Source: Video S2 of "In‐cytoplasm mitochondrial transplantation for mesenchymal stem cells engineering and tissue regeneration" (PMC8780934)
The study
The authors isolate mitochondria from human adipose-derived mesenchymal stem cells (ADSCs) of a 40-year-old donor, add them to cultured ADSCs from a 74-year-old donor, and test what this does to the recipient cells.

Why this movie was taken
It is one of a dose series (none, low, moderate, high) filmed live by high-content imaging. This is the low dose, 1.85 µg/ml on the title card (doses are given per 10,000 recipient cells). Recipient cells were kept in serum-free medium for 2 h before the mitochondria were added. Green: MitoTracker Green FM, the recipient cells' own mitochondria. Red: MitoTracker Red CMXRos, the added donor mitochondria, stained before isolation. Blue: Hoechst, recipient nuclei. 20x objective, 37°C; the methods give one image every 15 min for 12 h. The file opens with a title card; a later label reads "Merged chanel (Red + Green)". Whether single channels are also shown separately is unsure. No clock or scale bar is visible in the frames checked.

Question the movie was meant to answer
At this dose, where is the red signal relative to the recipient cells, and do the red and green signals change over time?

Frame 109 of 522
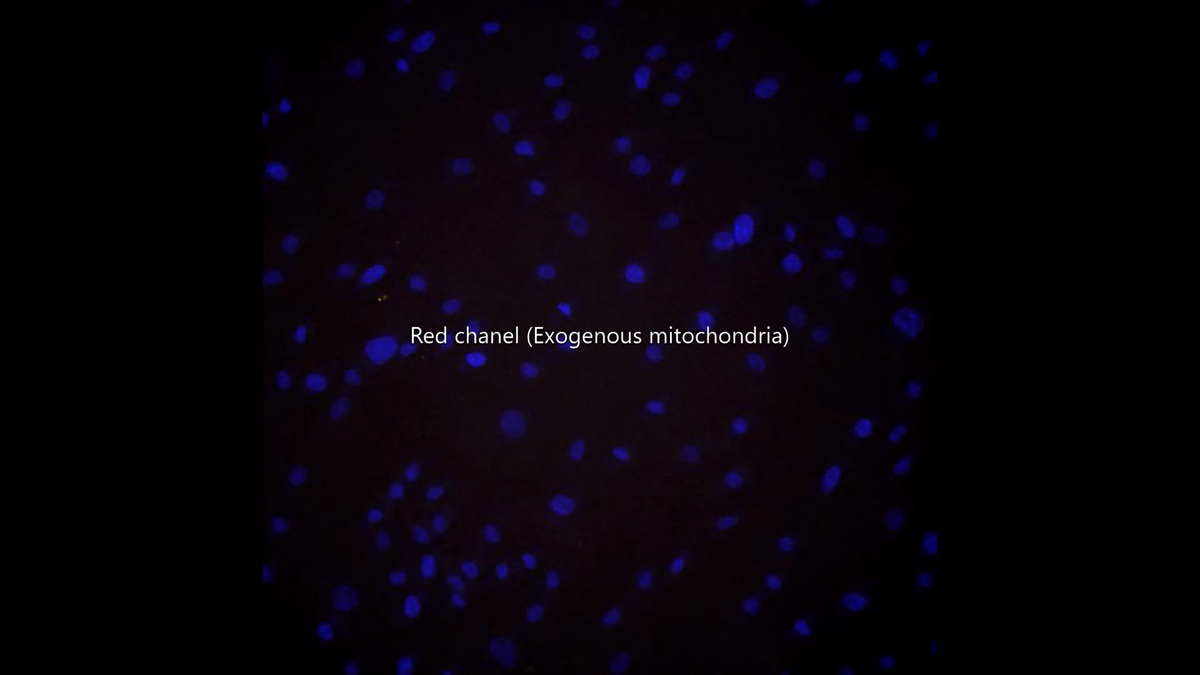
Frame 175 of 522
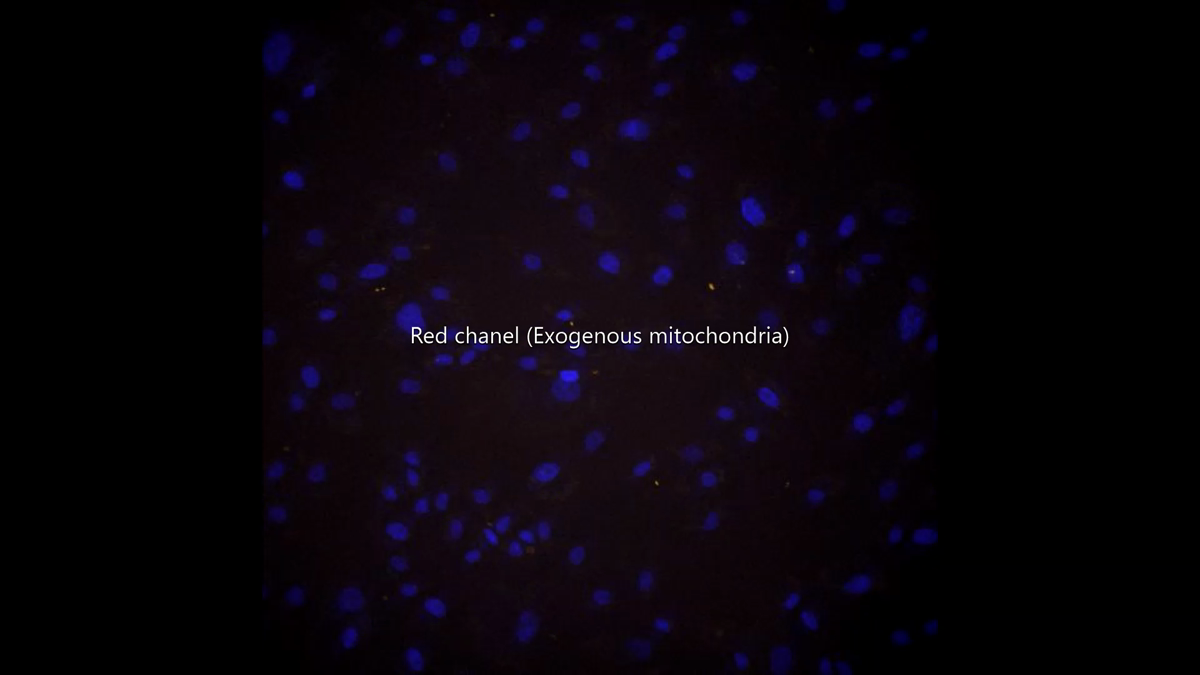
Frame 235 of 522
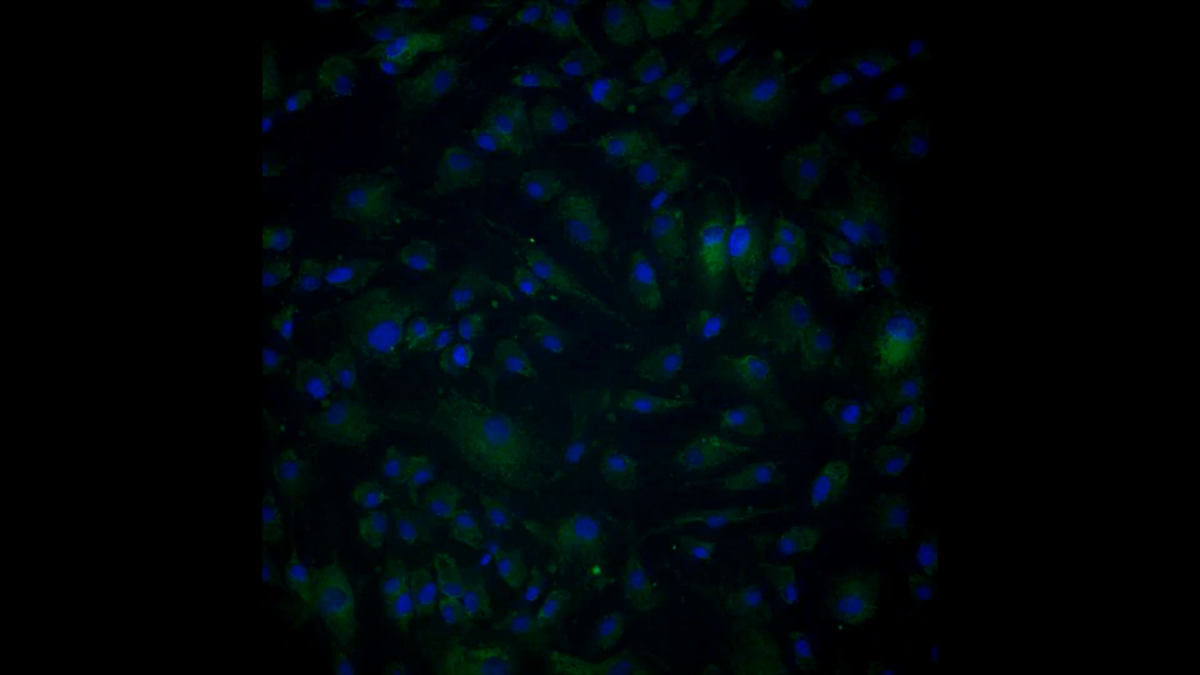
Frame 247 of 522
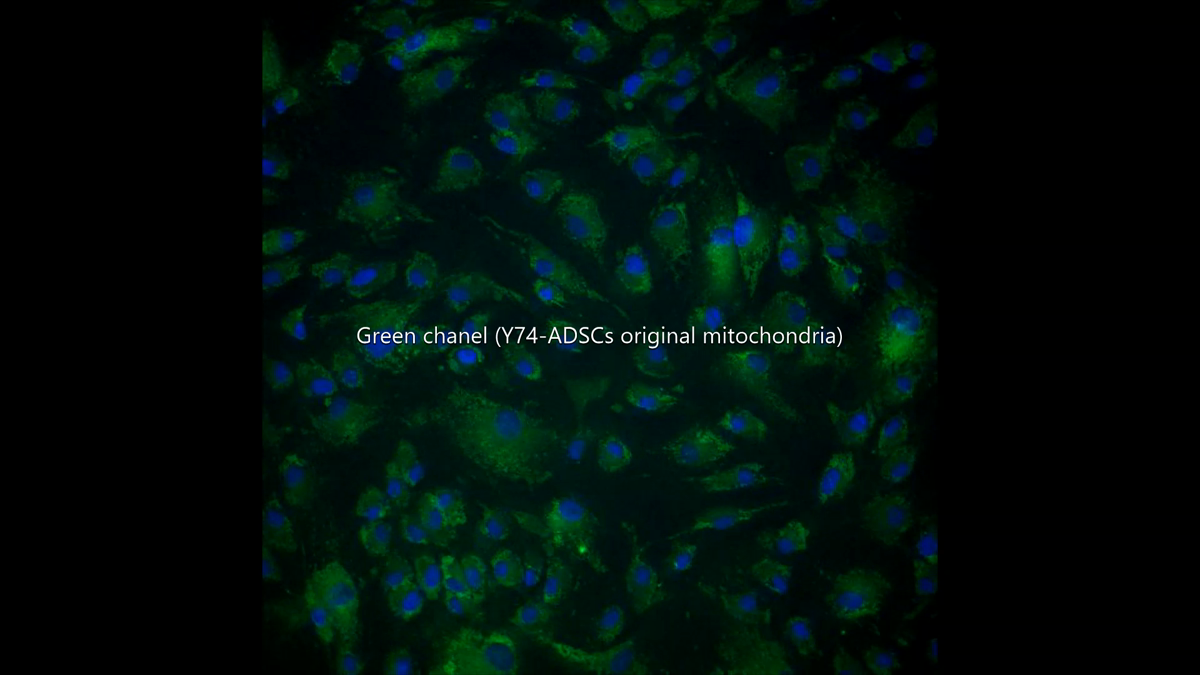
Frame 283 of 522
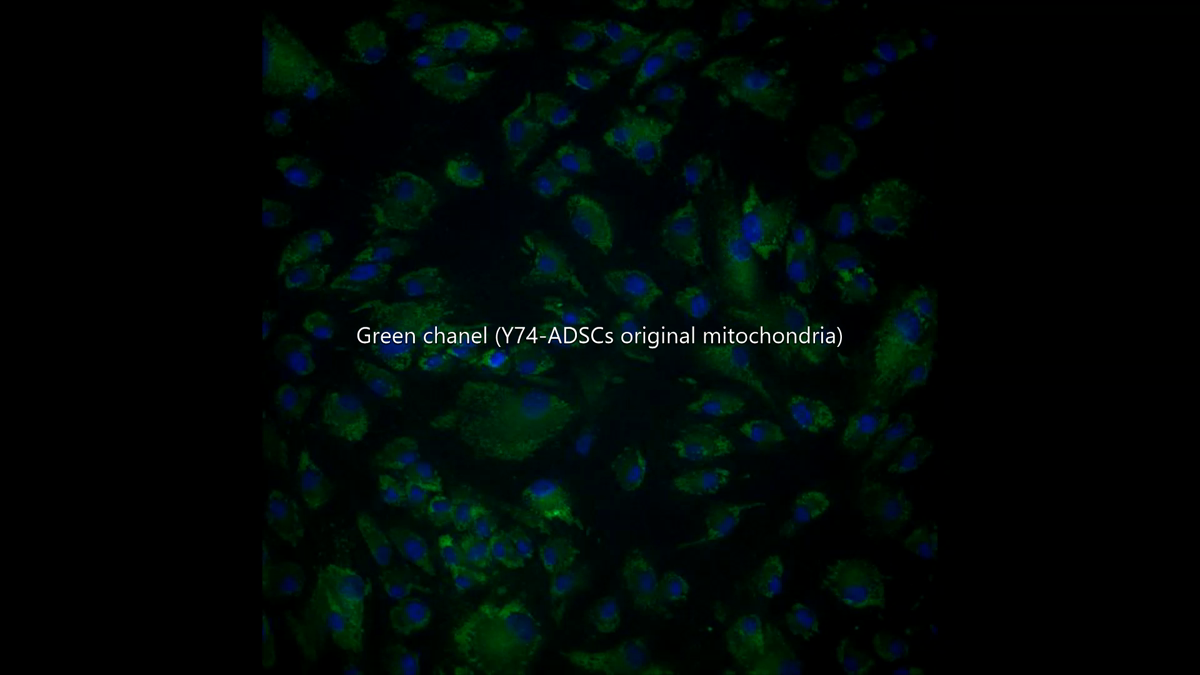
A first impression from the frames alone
A faint CMXRos haze builds up around many recipients that have no distinct donor speck. In the frames, bright donor specks stay few, yet a very weak signal appears around many nuclei late in the donor channel. The earlier notes record that it follows the host mitochondria and is absent from the untreated companion movie. CMXRos binds thiols but can be incompletely retained. Inference: dye released from a few donor organelles is reloading polarised host mitochondria, or many sub-resolution fragments are being delivered. The first would matter for every CMXRos transfer assay, because the hosts would look as if they had received mitochondria. MitoTracker Green bleed-through is a rival, since host granules also become sharper at this stage.

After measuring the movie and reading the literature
Dye likely leaks from donor to host mitochondria
In a movie where few red-stained donor mitochondria were added, about 87% of the cells with no visible donor particle still showed a faint red pattern matching their own mitochondria, most likely because dye moved without the organelles, though that cause was not tested.

Donor mitochondria stained with CMXRos were added to old-donor stem cells, and red was read as donor organelles entering them. The first reader saw, at the lowest dose, a weak red haze around recipients with no distinct red speck. The tests that would settle its cause (cell-free supernatant, tagged donors, depolarised hosts) cannot be run on these files, so the cause below is inferred.

The haze itself is real. Brightness is rescaled image by image, so I asked whether red follows the recipients' own green mitochondria. With nuclei, label and specks masked, correlation rises from 0.16 to about 0.55, against a shifted-image null of at most 0.04. It is lost at an 8-pixel shift, and in 5 of 5 steps tested red fits the green of the same moment best. It starts by the second or third image, earlier than reported. About 87% of 37-45 speck-free cells show it, against 5-19% of untreated cells after the first image, but 45% at the first, so the per-cell rule is imperfect. Haze is not significantly linked to specks.

The other two treated movies show red on the host pattern more strongly. Their course differs: correlation is flat at moderate dose and falls at high dose, and the share of moderate-dose cells drops from 98% to 80-82%. In the untreated movie haze over background is 0.005-0.009 against about 0.13, and a synthetic 2% haze was detected there. Bleed-through may supply about 4-17% of the haze, depending on normalisation, but not most of it.

The best reading is that dye leaves the donor preparation and stains host mitochondria (about 80%). Random spots needed about 100 per cell to match the overall correlation and still missed the fine alignment. Two results go against a simple form: haze does not scale with each cell's green contrast, and it varies more between cells than a uniform tint should. Donor particles down to 100 nm exist, so small fragments joining the host network remain possible.

The paper plots this signal without separating it. Figure 2a shows red reproducing host filaments, and Figure 2c scores the low dose under 5%. Positive cells were called by spots, but uptake was total red within the green-defined cytoplasm, which would include the haze. No dye-transfer control appears in the passages and legends read.

CMXRos transfer without organelles is known, including from a mitochondria/vesicle pellet. What is left is a case with isolated mitochondria, doses and an untreated control, one field each. It does not show that no donor mitochondria entered, and it does not test the functional claims.

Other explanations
1. Many sub-resolution donor fragments taken up, lying along or fused with the host network: about 13%. For: Fig 1b shows particles from about 100 nm, below the resolution here; cell-to-cell variation is larger than a uniform tint gives. Against: about 100 spots per cell needed in the simulation, and random placement still misses the fine alignment. Targeted or fused fragments are not excluded.
2. MitoTracker Green bleed-through as the main source: about 3%. The untreated movie has brighter green (contrast 38-41 vs 17-31) and a red channel stretched to noise, yet haze/background is 0.005-0.009 vs about 0.13. Its residual signal equals roughly 4-8% of the late low-dose haze by haze/background, or 8-17% by haze/(centre-edge), so it can contribute a minor part. Caveat: display scales differ and no fixed-scale data exist.
3. Focus, autoscale or compression artefact: about 2%. Scaling is real, and sharper late green could raise correlation a little, but the same-moment, zero-shift match is not produced by scaling.
4. Starvation autofluorescence: about 2%; not seen in the untreated cells.

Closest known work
Nearest: PMC13030966 (opened): CMXRos reaches neuronal mitochondria within minutes from astrocytes, and also from conditioned medium and from both a resuspended mitochondria/EV pellet and its supernatant, without the GFP-tagged mitochondria. Same dye and end point. Differs: neurons, conditioned medium and not a dosed kit isolate, and proof by genetic label, which is missing here. Left as new: an isolated-mitochondria dose series in stem cells, with an untreated control, where a public uptake movie shows the host pattern in cells without a visible donor.
PMC10917768 (opened): MitoTracker Red signal passes between cells without mitochondria, even from red blood cells; largely contact-dependent, simple leakage excluded by washing. Live donor cells, not isolates.
PMC12298701 (opened): isolated mitochondria with MitoTracker Deep Red, dose-dependent signal and donor mtDNA; no leak control in the passages read. It shows real uptake may coexist.
PMC12217326 and PMC13643006 (opened): no dye-transfer caveat found with the words searched.
PMC6343292 (not opened; abstract opening): isolated mitochondria into MCF-7 cells.

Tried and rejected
Raw red brightness over time: autoscaled per image. Haze/background alone: unstable when background clips (low-dose steps 11, 13; many moderate/high steps). Gradient of haze around specks: none significant. Haze proportional to host green per cell: not shown, p 0.10-0.63, although a simple dye-loading law would predict it. Rising correlation at higher doses: not seen; flat at moderate, falling at high. Simulated 3-10 random spots per cell: removed by the speck mask, not informative. Nuclear red, including the small bright nucleus by the flat cell: also over nuclei in untreated cells, so masked and not counted. Dose proportionality: not measurable in rescaled video.

